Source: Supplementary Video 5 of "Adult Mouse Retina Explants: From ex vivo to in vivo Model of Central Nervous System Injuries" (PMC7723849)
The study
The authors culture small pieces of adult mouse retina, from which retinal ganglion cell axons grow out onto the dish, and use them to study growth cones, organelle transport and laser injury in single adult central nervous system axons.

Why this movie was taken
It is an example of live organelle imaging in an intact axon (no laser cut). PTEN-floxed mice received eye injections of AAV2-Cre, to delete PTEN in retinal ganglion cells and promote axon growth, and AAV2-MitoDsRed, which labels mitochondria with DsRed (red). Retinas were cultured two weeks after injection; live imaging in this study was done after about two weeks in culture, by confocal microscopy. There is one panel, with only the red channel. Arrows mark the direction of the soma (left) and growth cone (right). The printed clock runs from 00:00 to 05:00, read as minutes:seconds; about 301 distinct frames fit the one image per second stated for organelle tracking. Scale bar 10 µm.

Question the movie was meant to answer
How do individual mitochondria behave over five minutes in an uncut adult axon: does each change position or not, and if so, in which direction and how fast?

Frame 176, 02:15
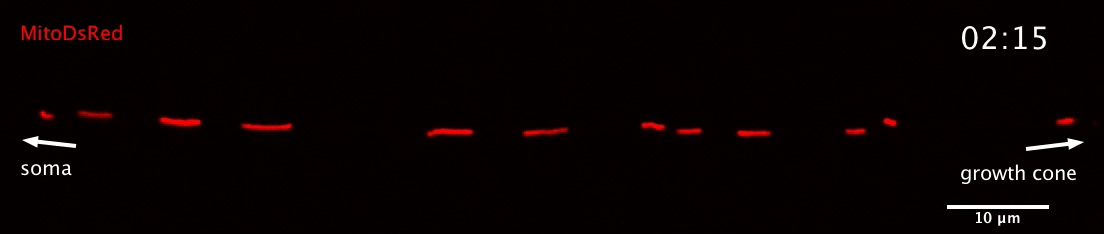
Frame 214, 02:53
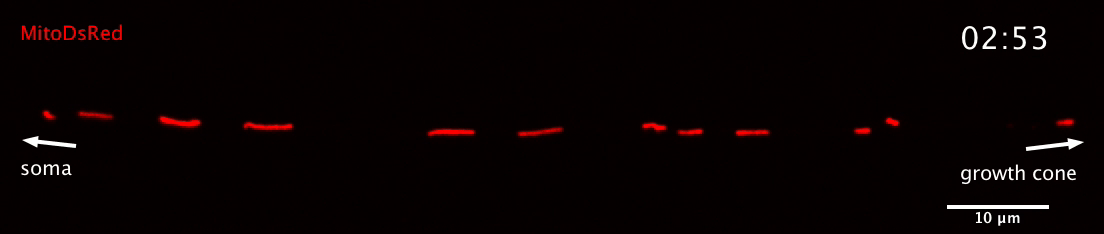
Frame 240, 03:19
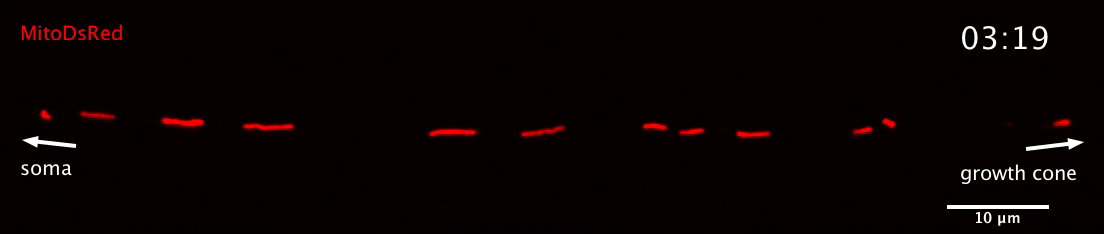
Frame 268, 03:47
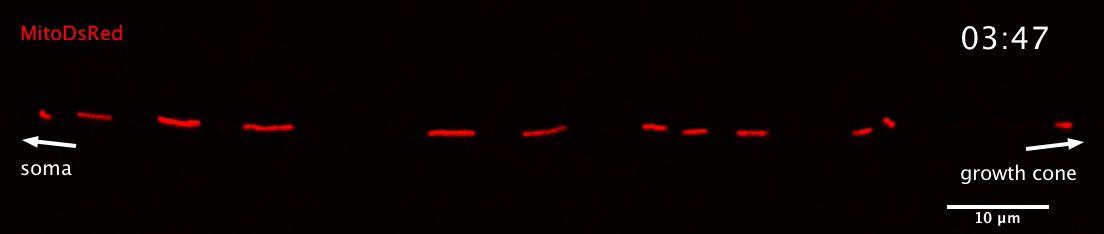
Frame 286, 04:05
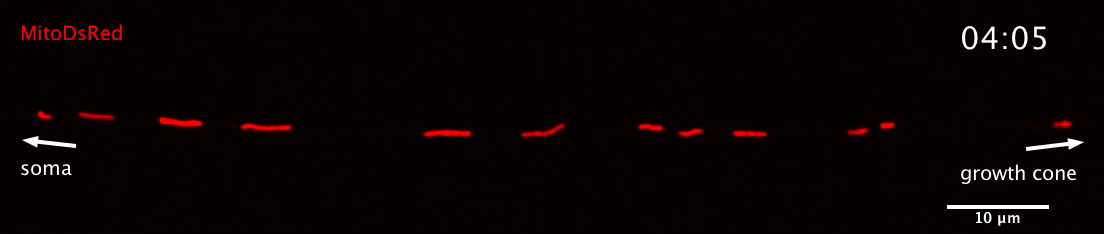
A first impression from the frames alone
Small, dim MitoDsRed-bearing bodies run soma-ward at 1-3 µm/s past twelve parked mitochondria. Seen: round bodies well under 1 µm, far dimmer than the mitochondria, cross about 13 µm toward the soma repeatedly from about 02:14 (for example 02:23-02:27, 02:53-03:00, 03:19-03:23, 04:05-04:09), with some pauses, while no bright mitochondrion makes a run. Known: retrograde endosomes, lysosomes and autophagosomes use dynein, and axonal mitochondria usually travel below about 1 µm/s. Inference: the matrix marker may be leaving this axon in degradative organelles or mitochondria-derived vesicles, so the axon would export mitochondrial material while its mitochondria stay put. The background does not mention this second DsRed population; very small mitochondria or mistargeted DsRed remain possible.

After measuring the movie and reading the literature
Faint red specks stream past parked mitochondria
In one filmed adult mouse retinal axon, while all 12 mitochondria stayed parked, tiny specks no brighter than about one-twentieth of the mitochondria ran mostly toward the cell body at about 1-3 micrometres per second, appearing first at the growth-cone end; what the specks are is unknown.

Identity cannot be settled here: no second marker and no unlabelled axon was filmed. Everything below is one axon in one movie.

The film asked whether mitochondria move. None of 12 does: the largest five-second average step is 0.16 µm/s, in line with the paper's 90% stationary figure. Between them, specks about 0.4 µm wide and at most 5% as bright on the display step toward the soma. All seven distal runs chained by eye go soma-ward at 1.1-3.2 µm/s, with pauses. The velocity scan stands above off-axon background and shuffled time. The first reader's observation is confirmed, with limits. In the mid-axon gap the direction is less clean: growth-cone-ward scores also pass the null, and automated soma-ward links there run only 0.4-0.7 µm/s. The first minute holds a faint speck and a fast streak the other way.

The specks appear first near the growth-cone side (138 s) and last near the soma side (247 s), in order, at about 0.86 µm/s. Coding noise also changes, at 103-134 s, but with no relation to position, so it cannot create the order, though it may hide earlier bodies. The order leans on a small leading group: without it rho falls to -0.41, or about -0.7 with wider exclusions. If paired specks count as single entries, the quiet start has a 9-17% chance under steady sparse traffic. The LysoTracker axon shows no such order. I therefore treat the front as a lead.

What are they? One LysoTracker axon has soma-ward runs of similar speed. One MitoTracker axon has none in its long gap, where equal spots would be seen, though short gaps gave marginal slow early peaks. LAMP1 organelles elsewhere average 1.48 µm/s retrograde; optic-nerve LC3 vesicles about 0.5 µm/s, and the source's own lysosomes 0.6 µm/s. Retrograde endo-lysosomal or autophagic carriers are my best guess, about 0.5. Tiny mitochondria, mitochondria-derived vesicles and autofluorescent lysosomes stay open. Export of mitochondrial matrix is not shown.

The source neither reports nor plots these bodies; its one MitoDsRed panel is two stills. Retrograde degradative traffic is well known, so this is a new case of a known kind. Next: MitoDsRed with LAMP1 and an outer-membrane marker, an unlabelled axon at the same settings, and several axons with varied dark time before recording.

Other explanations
1) Tiny or fragmented mobile mitochondria: about 0.2. For: matrix marker. Against: steps up to 3-4.5 µm/s, at most about 5% brightness, no clear 6A counterpart.
2) Mitochondria-derived vesicles proper: about 0.1. No budding seen, no marker.
3) Autofluorescent or bleed-through endo-lysosomes without DsRed: about 0.12. No unlabelled control exists; nothing excludes it.
4) A fasciculated second neurite: about 0.05; spots within 0.1-0.2 µm of the ridge, unresolvable.
5) Noise, compression or drift as the bodies themselves: under 0.03; no off-axon pixels over the same threshold.
For the arrival order: (a) distal release of a cohort, cause unknown; (b) bodies bleached by earlier exposure, unbleached ones entering later, not excluded; (c) chance bunching of sparse traffic: if the 7 late distal runs are independent, P(at most 1 in the first 134 s) is 0.024, but if paired specks leave 4-5 independent entries it is 0.09-0.17, so chance is not excluded; (d) coding quality: off-axon noise rises at 103-134 s in all bins, unrelated to position (rho 0.22, p 0.53). It cannot make a 110 s order, but it does precede the first distal arrivals, so earlier dim bodies may be hidden.

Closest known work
Nearest, opened: PMC11134632, LC3 vesicles in rat optic nerve axons, 85% of movers retrograde at 0.46-0.54 µm/s; same cell type and direction, slower, no mitochondrial reporter. PMC9718525 (opened): LAMP1 organelles in mouse axons, retrograde 1.48 µm/s; best speed match, other neuron, no mitochondrial reporter. PMC7723849 (source, opened): LysoTracker organelles in the same preparation, mostly retrograde. What is left as new: a dim, fast soma-ward population in a matrix-DsRed movie, in one axon, and its distal-first appearance.
Also opened: PMC8209475 (mitoDsRed and GFP-LC3 in corticospinal axons; line scans, not live traffic, in passages read); PMC5604968 (MitoDsRed, PTEN/SOCS3-null cortical axons; whole mitochondria, mainly anterograde gain); PMC6333918 (Rab7a endosomes pause on mitochondria in RGC axons); PMC12005423 (autophagosomes and endosomes retrograde from distal axon, separate); PMC7896009 (mitochondria return retrogradely in zebrafish); PMC5235353 (retrograde autophagosomes; no relevant matrix-reporter passage found).
Abstract only: PMC12599881 (RGC axons shed mitochondria to astrocytes); PMC5187584 (stimulus-induced retrograde transport).

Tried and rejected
First crop lay below the axon; redone. A loose onset criterion gave a weak order (rho -0.52, p 0.13); rank-based arrival over many thresholds replaced it, so the strong result was reached on a second try. Removing the leading cohort, Poisson bunching, coding-noise timing and the 7A arrival analogue were run (first attempt, a check, failed on syntax): they weaken the front, as reported. Extrapolating the front to the growth cone was dropped because the field's distance from it is not stated. Budding from visible mitochondria was not seen. 7A has a display step at about 158 s, so its comparison is limited to speed class. The codec's detection limit before 130 s could not be measured. Ten searches found no earlier report; weak evidence of absence.

